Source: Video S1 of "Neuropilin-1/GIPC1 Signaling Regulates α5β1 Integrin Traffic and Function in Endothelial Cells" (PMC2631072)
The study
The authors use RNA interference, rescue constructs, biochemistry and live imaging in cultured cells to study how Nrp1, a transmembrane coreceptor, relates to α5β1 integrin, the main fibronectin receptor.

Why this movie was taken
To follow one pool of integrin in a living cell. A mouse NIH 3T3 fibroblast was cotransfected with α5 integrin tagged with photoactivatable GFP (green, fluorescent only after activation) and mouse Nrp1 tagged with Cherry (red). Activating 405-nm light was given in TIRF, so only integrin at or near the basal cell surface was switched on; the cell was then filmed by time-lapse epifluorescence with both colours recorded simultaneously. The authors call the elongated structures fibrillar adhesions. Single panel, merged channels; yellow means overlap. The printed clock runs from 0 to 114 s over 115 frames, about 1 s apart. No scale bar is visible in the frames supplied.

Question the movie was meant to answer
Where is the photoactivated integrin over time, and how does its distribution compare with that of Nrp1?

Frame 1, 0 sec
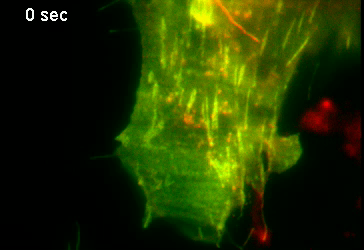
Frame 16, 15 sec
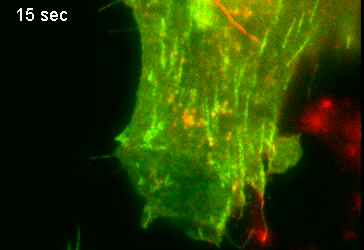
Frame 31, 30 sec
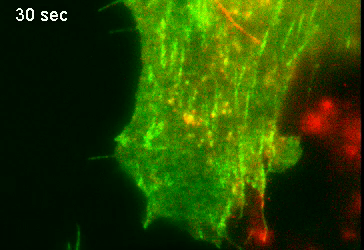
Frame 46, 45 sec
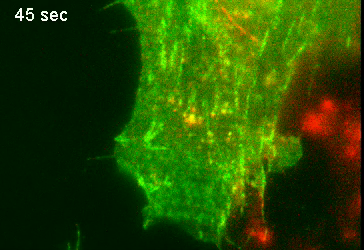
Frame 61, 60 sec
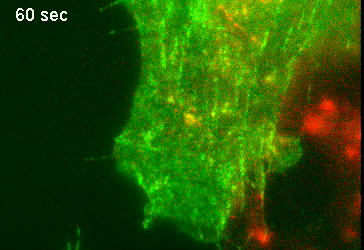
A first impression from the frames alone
The Nrp1 cluster gains α5 within seconds, in place and without visible carriers, then plateaus. Seen: the cluster shifts from Nrp1-dominated at 0 s to clearly dual-positive by about 9-15 s, with most of the gain by 30 s, while staying put. Established: integrin endocytosis is usually followed over minutes, although single vesicles can form within tens of seconds. Inference: such a prompt gain could mean that the cluster is a surface-connected compartment (invagination, tubule mouth or clathrin-rich patch) filled by lateral diffusion, or that the imaging light activates α5 already inside. Simple pinch-off, transport and fusion fits less easily. Cherry bleaching also changes the merged colour, so the α5 channel alone must be used.

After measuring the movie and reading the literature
Integrin 'gain' in Nrp1 cluster mostly display rescaling
In one cell, a spot rich in the receptor Nrp1 seems to fill with freshly lit integrin within seconds, but the movie stretches each frame as the dye fades; once that is estimated and removed, the spot's signal is flat for about 8 seconds and then falls, more slowly than the rest of the cell.

What cannot be tested comes first: there are no unscaled raw data, no film without the 405-nm pulse and no surface quenching, and this is one cluster in one cell (S2 is the same recording).

The first reader saw the large Nrp1 cluster turn from red to yellow in the first half-minute without moving. On screen that is right. In green alone it emerges in place, local excess 27 units at 0 s, 43 at 8 s, 67 at 30 s. Smaller Nrp1 puncta rise on average too, whereas green-only peaks fall. The cluster was not empty at the start, and its excess later drops to 12, so 'plateau' is only brief.

The step from 'brighter' to 'gains α5' is not supported as an absolute gain. The saturated green fraction stays near 0.3% in every frame while empty background climbs from 1 to 67, the mark of per-frame stretching over a fading signal. Estimating the stretch from image noise, cluster excess is flat to about 8 s and halves by 30 s, while the cell falls further. The estimator recovers artificial dimming and finds no upward stretch in S3 or S4. Early on the margin is thin: a 10% rise before 8 s cannot be excluded.

Several measurements lean the other way. After de-stretching, 19 of 53 Nrp1 puncta are up at 8-10 s, though only 3 of 53 at 30 s. Against ten stationary structures outside the cell mask the cluster still gains relative to nine, by a median of about 1.14 at 30 s and above 1.5 for three. Against cell mean it doubles. So some selective retention or modest delivery, as the authors propose (Fig 7), may be real.

Slower fading could also reflect activation by the imaging light. In S3 the pulse adds 0.16 million units but the cell gains 1.97 million, with distant regions brightening from the first seconds and no travelling front; S4 gives 0.05 against 0.82 million (about 0.47 without background subtraction). These are two other cells under confocal light, and Cherry photoproducts are not excluded, so carrying this to S1 is inference. It does mean that Fig 8's recycling plot needs a no-pulse control; Fig S5 measured only a dim peripheral region.

A surface-connected compartment is not excluded but has no positive evidence: gain follows neither local initial brightness nor distance to adhesions. Cherry bleed-through accounts for at most a fifth.

Verdict: a real visual change, mostly display stretching plus unequal fading; low value as new biology.

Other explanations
(1) Imaging light activates α5-PA-GFP already in the Nrp1 compartment. FOR (2 of 2 confocal cells): in S3 background-subtracted total green rises 1.97M units against a pulse step of 0.16M (8%); 96-100% of 118 tiles >80 px away brighten, half-times 14-24 s beyond 40 px with no later arrival at distance. S4: 0.82M against 0.05M (6%), 98-99% of 211 tiles; noise gain does not rise in either. AGAINST: other cells and confocal imaging, not 473-nm epi; no no-pulse control; 52 saturated pixels and out-of-plane activation make the S3 pulse an underestimate; S4 background falls, so without subtraction its cell rise is about 0.47M rather than 0.82M; green gain tracks initial red (rho 0.54-0.71), so a Cherry photoproduct is not excluded; net signal falls in S1. Main cause of the displayed change 15%; contributory 40%.
(2) Real transfer from adhesions by endocytic carriers (authors). FOR: enrichment over cell mean in Nrp1 puncta but not green-only peaks; 19 of 53 puncta up at 8-10 s after de-stretching; biochemistry in the paper. AGAINST: no absolute rise in the cluster; no dependence on distance to adhesion (rho 0.08, p=0.58, n=53). Carriers were not tracked, so 'without visible carriers' is untested. Main cause 16%; contributory 40%.
(3) Surface-connected compartment filled by diffusion. FOR: static; local surround/cell rises 0.85 to 1.04 by 15 s, so α5 around it redistributes. AGAINST: surround then falls to 0.92 while relative cluster excess grows; gain does not follow local initial brightness (rho -0.13, p=0.34). Connection untested. Main cause 7%.
(4) Bleed-through, autofluorescence or FRET dequenching: <=20% from the debris control; a constant signal would keep growing relative to the cell, but it falls to 0.14; FRET efficiency of 11.5% allows about 13%. Main cause 2%.

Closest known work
Nearest: PMC2631072 (opened, source): same cell, same claim of seconds-scale enrichment of Nrp1 vesicles; differs in reading it as endocytosis. Left as new: only the caution that the displayed rise is not an absolute gain for this one cluster, and that S3/S4 brighten beyond the pulse; no new biology. 
PMC3507630 (opened, passages): paGFP-α5 activated at Cherry-CLIC3 vesicles, loss from vesicle with gain at nearby membrane; same probe and logic as S3, different compartment. 
PMC11126613 (opened, passages): NRP1/NRP2 co-traffic α5 in endothelial cells; photoactivated α5 used, not fast in-place filling. 
PMC5603536 (opened, passages): ecto-pHluorin/Halo β1 separates surface from internal integrin, the probe needed here; not Nrp1 clusters. 
PMC8298100 (opened, passages): α5β1 in 30-nm nanovesicles, a reason carriers could be invisible; no Nrp1 seen. 
PMC9534557 (opened): Expression of Concern about a blot in Fig 10F, unrelated to this movie. 
PMC3633923 (opened, keyword passages): PA-GFP imaged at 488 nm; no imaging-light activation in the passages returned. 
Searches returned no paper quantifying blue-light activation of PA-GFP; that this can happen is background knowledge, not checked here.

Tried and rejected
Drift or cluster movement: rejected. Cherry bleed-through or constant autofluorescence as main cause: rejected by debris and late fall. Refilling of dark activation bands as the cause of puncta gain: no correlation. Red-channel adhesions at 0-6 s fade before the green ones, which might be GFP bleed into red; not quantified, and off-cell green fibres at lower left show almost no red (0.1-0.3), so no claim. Carrier tracking not attempted: at 1 s and this noise a null would be uninformative. My earlier statement that de-stretched signal 'never rises' was too strong for 0-8 s and for individual puncta; a check narrows it.

